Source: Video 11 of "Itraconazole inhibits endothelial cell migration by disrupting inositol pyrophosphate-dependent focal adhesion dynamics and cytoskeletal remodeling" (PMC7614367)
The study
The authors ask how itraconazole acts on cell migration, focal adhesions and the actin cytoskeleton, and whether the enzyme IP6K1, which makes the signalling molecule 5-InsP7, is involved. They use human endothelial cells (HUVECs) and mouse embryonic fibroblasts (MEFs), wild type or lacking IP6K1.

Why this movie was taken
It is one of four movies of cell movement comparing wild-type and IP6K1 knockout MEFs, each given DMSO or itraconazole (3 µM) for 24 h. This one is the knockout with DMSO, the vehicle control. The cells express GFP (green), used here to show the cell body and its outline; it does not label actin or adhesions. Single panel, live confocal imaging in a glass-bottom dish, one picture per minute for 30 min (about 31 distinct frames, repeated in the file). No clock or scale bar is visible in the first and last frames; the matching figure uses a 20 µm bar.

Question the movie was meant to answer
How do the outline and position of an IP6K1 knockout fibroblast behave over 30 min without itraconazole?

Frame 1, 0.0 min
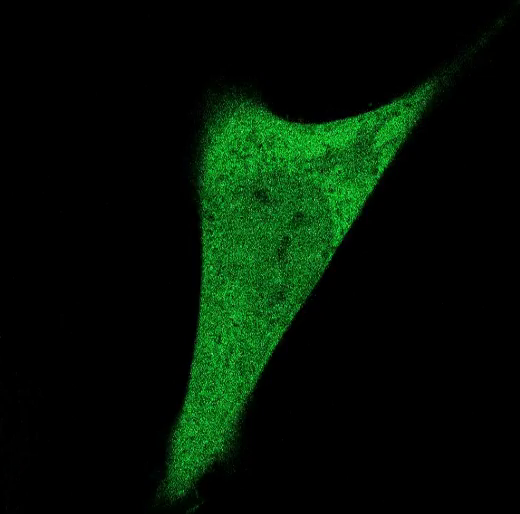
This IP6K1 knockout fibroblast is spread and held under tension between a few anchored extremities. A fibroblast crawls by polymerising actin to push out thin lamellae, gripping the substrate through integrin-based focal adhesions, and contracting actomyosin to pull the body forward and peel off the rear. IP6K1 makes 5-InsP7, and in other studies losing the enzyme impaired fibroblast migration and adhesion signalling. Here the knockout receives only DMSO, so it shows how the outline and position behave without either the enzyme or itraconazole.

The cell has three extensions: a blunt corner with a soft, fading margin, a long tapering process that runs out of the field, and a narrower arm at the opposite end. The margin between the blunt corner and the process bows inward, and the long flanks are smooth and taut, as expected when contractile cortex or edge bundles pull between adhesions, though GFP shows neither actin nor adhesions. The soft corner is probably a thin lamella, or membrane leaving the confocal plane. GFP fills the cytoplasm and also enters the large, dimmer nucleus, where the dark patches are probably nucleoli; small dark spots in the cytoplasm are probably organelles excluding GFP. One frame cannot tell front from rear.

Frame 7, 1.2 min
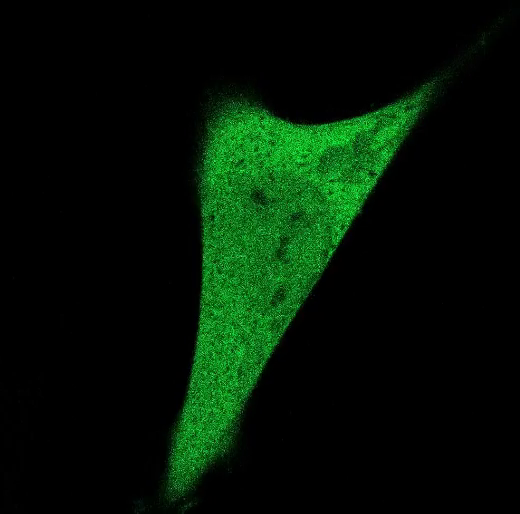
The knockout cell holds its shape and position over this first minute. The inward-bowed margin and both long flanks lie almost where they were, so tension and anchorage are probably near balance, with no net advance or retraction. The nucleus stays put too, its presumed nucleoli keeping their positions. Those nucleoli look sharper and the cytoplasm brighter, more likely from a small focus shift than from real GFP redistribution.

Two places do differ. At the base of the long process, the dim zone has become a more compact, rounded patch. Crowded organelles that exclude GFP are probably being rearranged there, although a different optical slice would look similar. At the tip of the narrow arm, the fine ragged threads have given way to faint patches just beyond the cell body. This could be local turnover of thin membrane or retraction fibres, but it does not yet show whether this end is front or rear.

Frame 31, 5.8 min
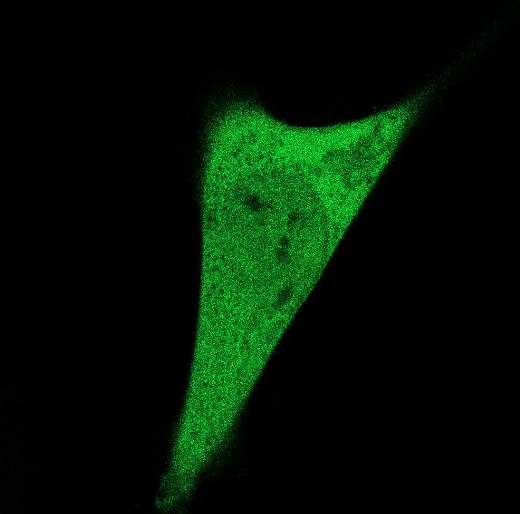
The knockout cell is drawing cytoplasm out of its long process while the opposite, narrow arm fills out at its tip. The GFP-rich cytoplasm steps back from the base of the process over several minutes, leaving a fainter strand that still runs out of the field. Actomyosin contraction probably pulls the cell body back while a distant adhesion holds the strand, though the process could also be lifting out of the confocal plane. At the narrow arm, the faint patches give way to a dim, continuous lobe, probably a small protrusion or spreading membrane. The two changes hint at a bias toward the arm, but the main body has not clearly moved.

The presumed nucleoli at the two ends of the nucleus shift slightly in opposite directions, possibly a slight rotation or deformation of the nucleus. The dim organelle zone keeps changing form, so the compact patch noted earlier was transient.

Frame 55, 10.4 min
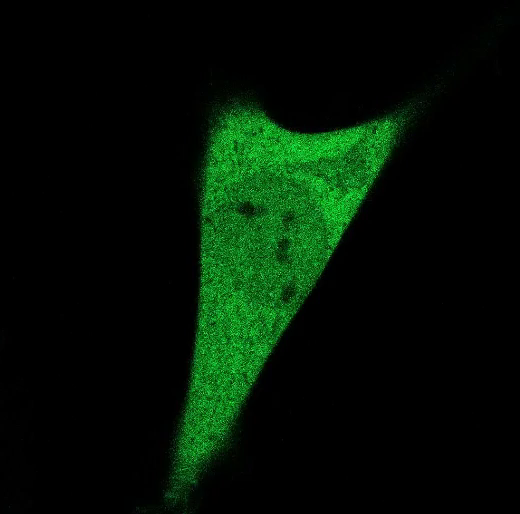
The knockout cell keeps drawing its cytoplasm in from the long process, in small steps rather than an abrupt release. The GFP-rich edge at the process base moves closer to the nucleus and the inward-bowed margin sinks slightly, while the strand beyond grows fainter. Sustained actomyosin pull against a weakening or thinning attachment would explain this, although the strand could also be leaving the confocal plane. Both flanks stay taut.

The narrow arm does not advance: its tip dims and thins, leaving faint threads and patches on the substrate, so the lobe I read as a possible protrusion was short-lived. This weakens the suggested bias toward the arm; the cell is trimming both ends without clear travel.

The presumed nucleoli keep turning together by several degrees, which favours nuclear rotation over deformation alone. Cytoskeletal forces on the nuclear envelope probably drive it. The organelle-rich zone has spread into a wedge between the nucleus and the bowed margin.

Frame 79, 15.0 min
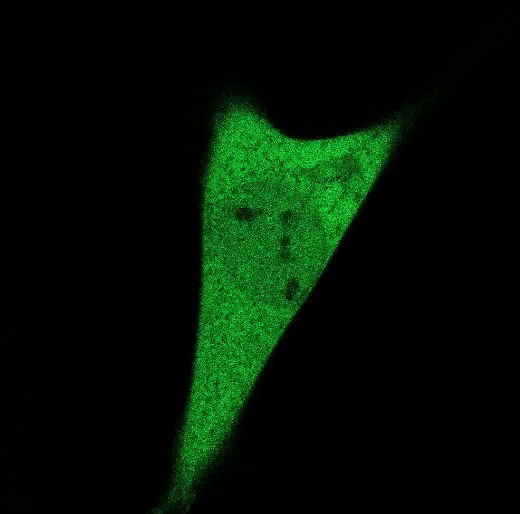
The knockout cell is now tightening between its anchors rather than leaving them. The inward-bowed margin sinks steadily toward the nucleus, and the blunt corner narrows into a more pointed peak whose tip stays at about the same height. This pattern fits contractile cortex pulling the free edge inward while an adhesion near the tip probably holds. The GFP-rich edge at the base of the long process also keeps retreating, at roughly two thirds of its earlier pace, and the strand beyond dims little further. The cell is losing spread area without clear travel.

Both extremities are briefly active around 11.5 min. A thin thread with a bright spot springs sideways from the narrow arm's tip and fades over the next two minutes, probably a short-lived protrusion or retraction fibre. In the same single image a compact spot shows far out on the long process, perhaps a vesicle or a bead of cytoplasm. The arm then becomes slimmer near its end but keeps faint contacts.

The presumed nucleoli turn together by roughly six degrees, with slight shortening between the outer ones, supporting rotation plus perhaps mild deformation or tilt of the nucleus. The organelle-rich wedge shrinks to a narrow band, and the cytoplasm beside the nucleus becomes mottled, probably as organelles redistribute.

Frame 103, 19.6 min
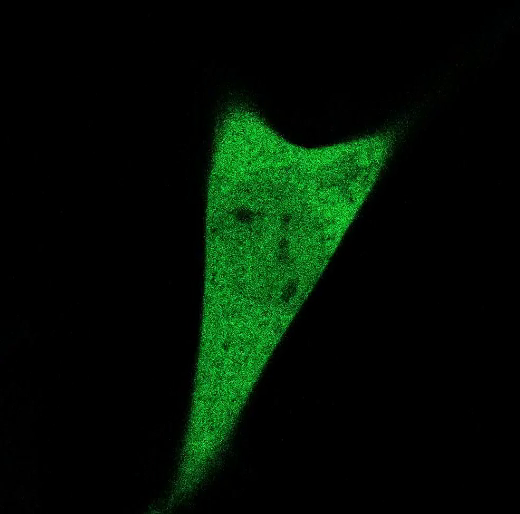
The knockout cell goes on contracting and is now drawn in from three sides. The bowed margin sinks gradually toward the nucleus and becomes more angular at its deepest point. The GFP-rich edge at the process base continues its retreat until about 17 min and then pauses, with only a very faint strand leading outward. The long flank below the blunt corner, until now nearly fixed, begins to edge inward along its whole length while the opposite flank holds. Actomyosin is probably drawing cytoplasm inward faster than the attached ends can release, though GFP does not report it.

The bright cytoplasm of the blunt corner and the presumed nucleoli dip slightly toward the narrow arm at about 17 min and then mostly return. The opposite flank does not shift with them, so this is more likely a brief internal movement, or a small focus change, than stage drift. The corner is therefore yielding only a little, and the nucleus ends almost where it began with its rotation nearly stopped. The cell is losing area rather than translocating. The narrow arm stays attached and thin, brightening briefly at its end but showing no sustained protrusion. The organelle-rich zone re-expands into a wedge and then becomes patchy, so its earlier shrinkage was temporary.

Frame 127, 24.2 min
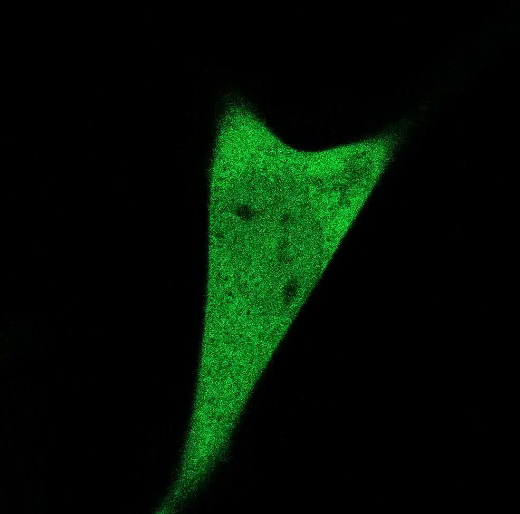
The knockout cell's contraction nearly pauses before starting again. The long flank below the blunt corner completes an inward step in the first minute and then changes little, while the opposite flank stays fixed. From about 21 to 23 min the bowed margin, the process base and the spread area all hold almost steady; by 24.2 min the margin has sunk a little further and rounded at its deepest point. Because several edges pause together, the pull and the resistance of the remaining anchors are probably close to balance across the cell, rather than one adhesion having caught. The blunt corner stays slim and pointed.

At the narrow arm, a ragged patch brightens beside the tip and shrinks within about a minute. The arm's own GFP-rich cytoplasm then fills the end as a smooth, bright taper reaching the edge of the field. This is more likely cytoplasm moving into the end, or the end settling into the focal plane, than loss of a contact.

The outer presumed nucleoli barely move while the middle ones fade, more likely from a focus change or slight nuclear tilt than from renewed rotation. The organelle-rich zone gathers again near the process base. The cell still remodels in place without clear travel.

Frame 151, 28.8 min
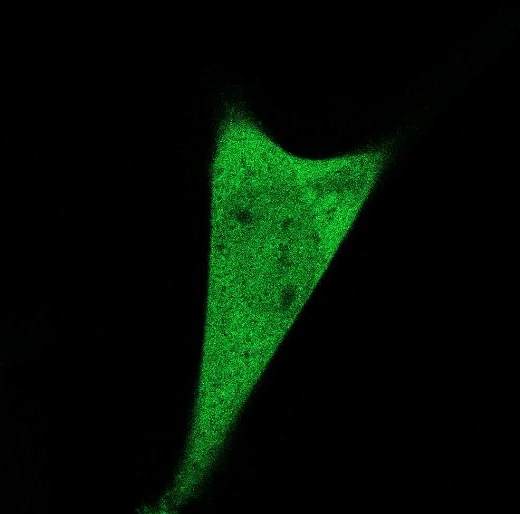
The knockout cell resumes drawing its wide end in, and its nucleus may be following slightly. The bowed margin sinks gradually, and the bright cytoplasm of the blunt corner and process base steps back toward the nucleus. The opposite flank stays put, so stage drift is unlikely. Actomyosin is probably still pulling the body away from its extremities; the strand beyond the process base is now so faint and diffuse that it may be lifting out of the focal plane. In the last minute the corner and most of the presumed nucleoli shift together toward the narrow arm, though a focus change could contribute.

The arm's end becomes more active than at any earlier time. Its bright cytoplasm keeps reaching the edge of the field, swells into a compact patch with a brief fine thread at about 27.7 min, and then spreads sideways into ragged patches. This is probably a new, patchy protrusion or contact. Wide-end withdrawal plus arm activity revives the idea of a bias toward the arm, but an earlier lobe there collapsed within minutes, and net travel remains very small.

The organelle-rich zone stretches into a band beside the bowed margin.

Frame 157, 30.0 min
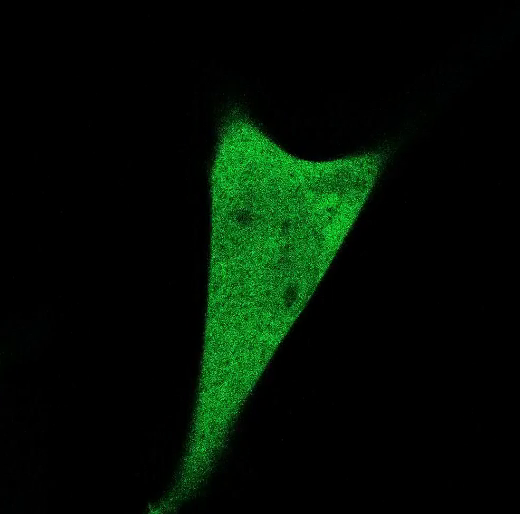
The knockout cell ends the recording still contracting at its wide end, without clear travel. The bowed margin and the process base move slightly further toward the nucleus, and the blunt corner narrows again. This fits continued actomyosin pull, but the strand beyond the process base is now barely detectable, so the movie cannot show whether thin membrane still tethers the body there.

The narrow arm keeps part of its recent gain: the ragged patches at its end shrink, but bright cytoplasm still fills the tip at the edge of the field, so this activity has weakened without collapsing. The presumed nucleoli hold their small shift toward the arm without adding to it. Both are compatible with a slight bias toward the arm, too small and too late to call migration.

Over 30 min, this cell lost about a quarter of its visible area, mostly at its wide end, and turned its nucleus, but established no clear leading lamella. Its average GFP brightness hardly fell, so bleaching does not explain the shrinking outline. One cell cannot show whether losing IP6K1 causes this.

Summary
A fibroblast balances actin-driven protrusion, adhesion to the substrate and actomyosin contraction; it travels when these are polarised so that the front advances while the rear releases. GFP fills this cell's body and shows only its outline. At 0 min the knockout cell is stretched between a blunt corner, a long process and a narrow arm. Its cytoplasm withdraws from the process base almost continuously until about 17 min, leaving a fading strand. The bowed margin sinks and the corner narrows, and from about 16 to 21 min the flank below the corner moves inward too. Contraction nearly pauses from about 21 to 23 min and then resumes to 30.0 min. The opposite flank stays nearly fixed, so the cell narrows and loses about a quarter of its visible area, probably by contraction against remaining anchors. The arm slims, with brief activity at its end around 5.8 and 11.5 min and stronger activity after 26 min. The nucleus turns mainly during the first 15 min, then hardly rotates, with only a small late shift toward the arm.

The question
Partly answered. Without itraconazole, this knockout cell's outline changes steadily while its position changes little. Comparing 0.0, 15.0 and 30.0 min shows this best: the bowed margin and process base retreat toward the nucleus, the corner sharpens, and one long flank barely moves. The mean position of the presumed nucleoli shifts only about an eighth as far as the process base, so withdrawal of the wide end is not matched by travel of the body. No broad lamella appears inside the field. The wild-type DMSO cell in the companion movie, by contrast, carries wide ruffling lamellae and releases a long process, so GFP can reveal both. The arm's thin material meets the field edge almost from the start and its bright cytoplasm stays there from 24.2 min, so extension beyond it could be missed, and I cannot exclude a slow start of movement that way. The movie holds 27 distinct images, so at one per minute it would cover about 26 min. One cell per condition cannot reveal the effect of IP6K1 loss.

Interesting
First, the presumed nucleoli turn together by roughly 20 degrees between 0 and 15.0 min, then nearly stop while the edge keeps withdrawing. The outer two also come about a tenth closer in that time, so some deformation or tilt probably accompanies the turn. Nuclear rotation may depend on forces other than edge contraction, such as microtubule motors. I am fairly sure of the turn, not its cause. Labelling DNA and microtubules, then inhibiting dynein or myosin II, would test it.

Second, the process base withdraws for about 17 min, pauses for about 6 min and resumes, while the strand beyond grows faint and diffuse. Adhesions may hold thin membrane as cytoplasm drains from it, or the process may lift out of the focal plane. Bleaching is unlikely, because the cell body hardly dims. I am sure of the pause, not of its cause. Z-stacks with a membrane marker and paxillin, plus myosin inhibition, would separate these.

Third, a GFP-poor zone near the process base repeatedly spreads, shrinks and regathers. Organelles may be crowding there as the cytoplasm contracts. This is tentative, since the optical slice may shift. Mitochondrial, ER and lysosomal markers in z-stacks would identify it, and comparison with wild-type cells would test any IP6K1 link.

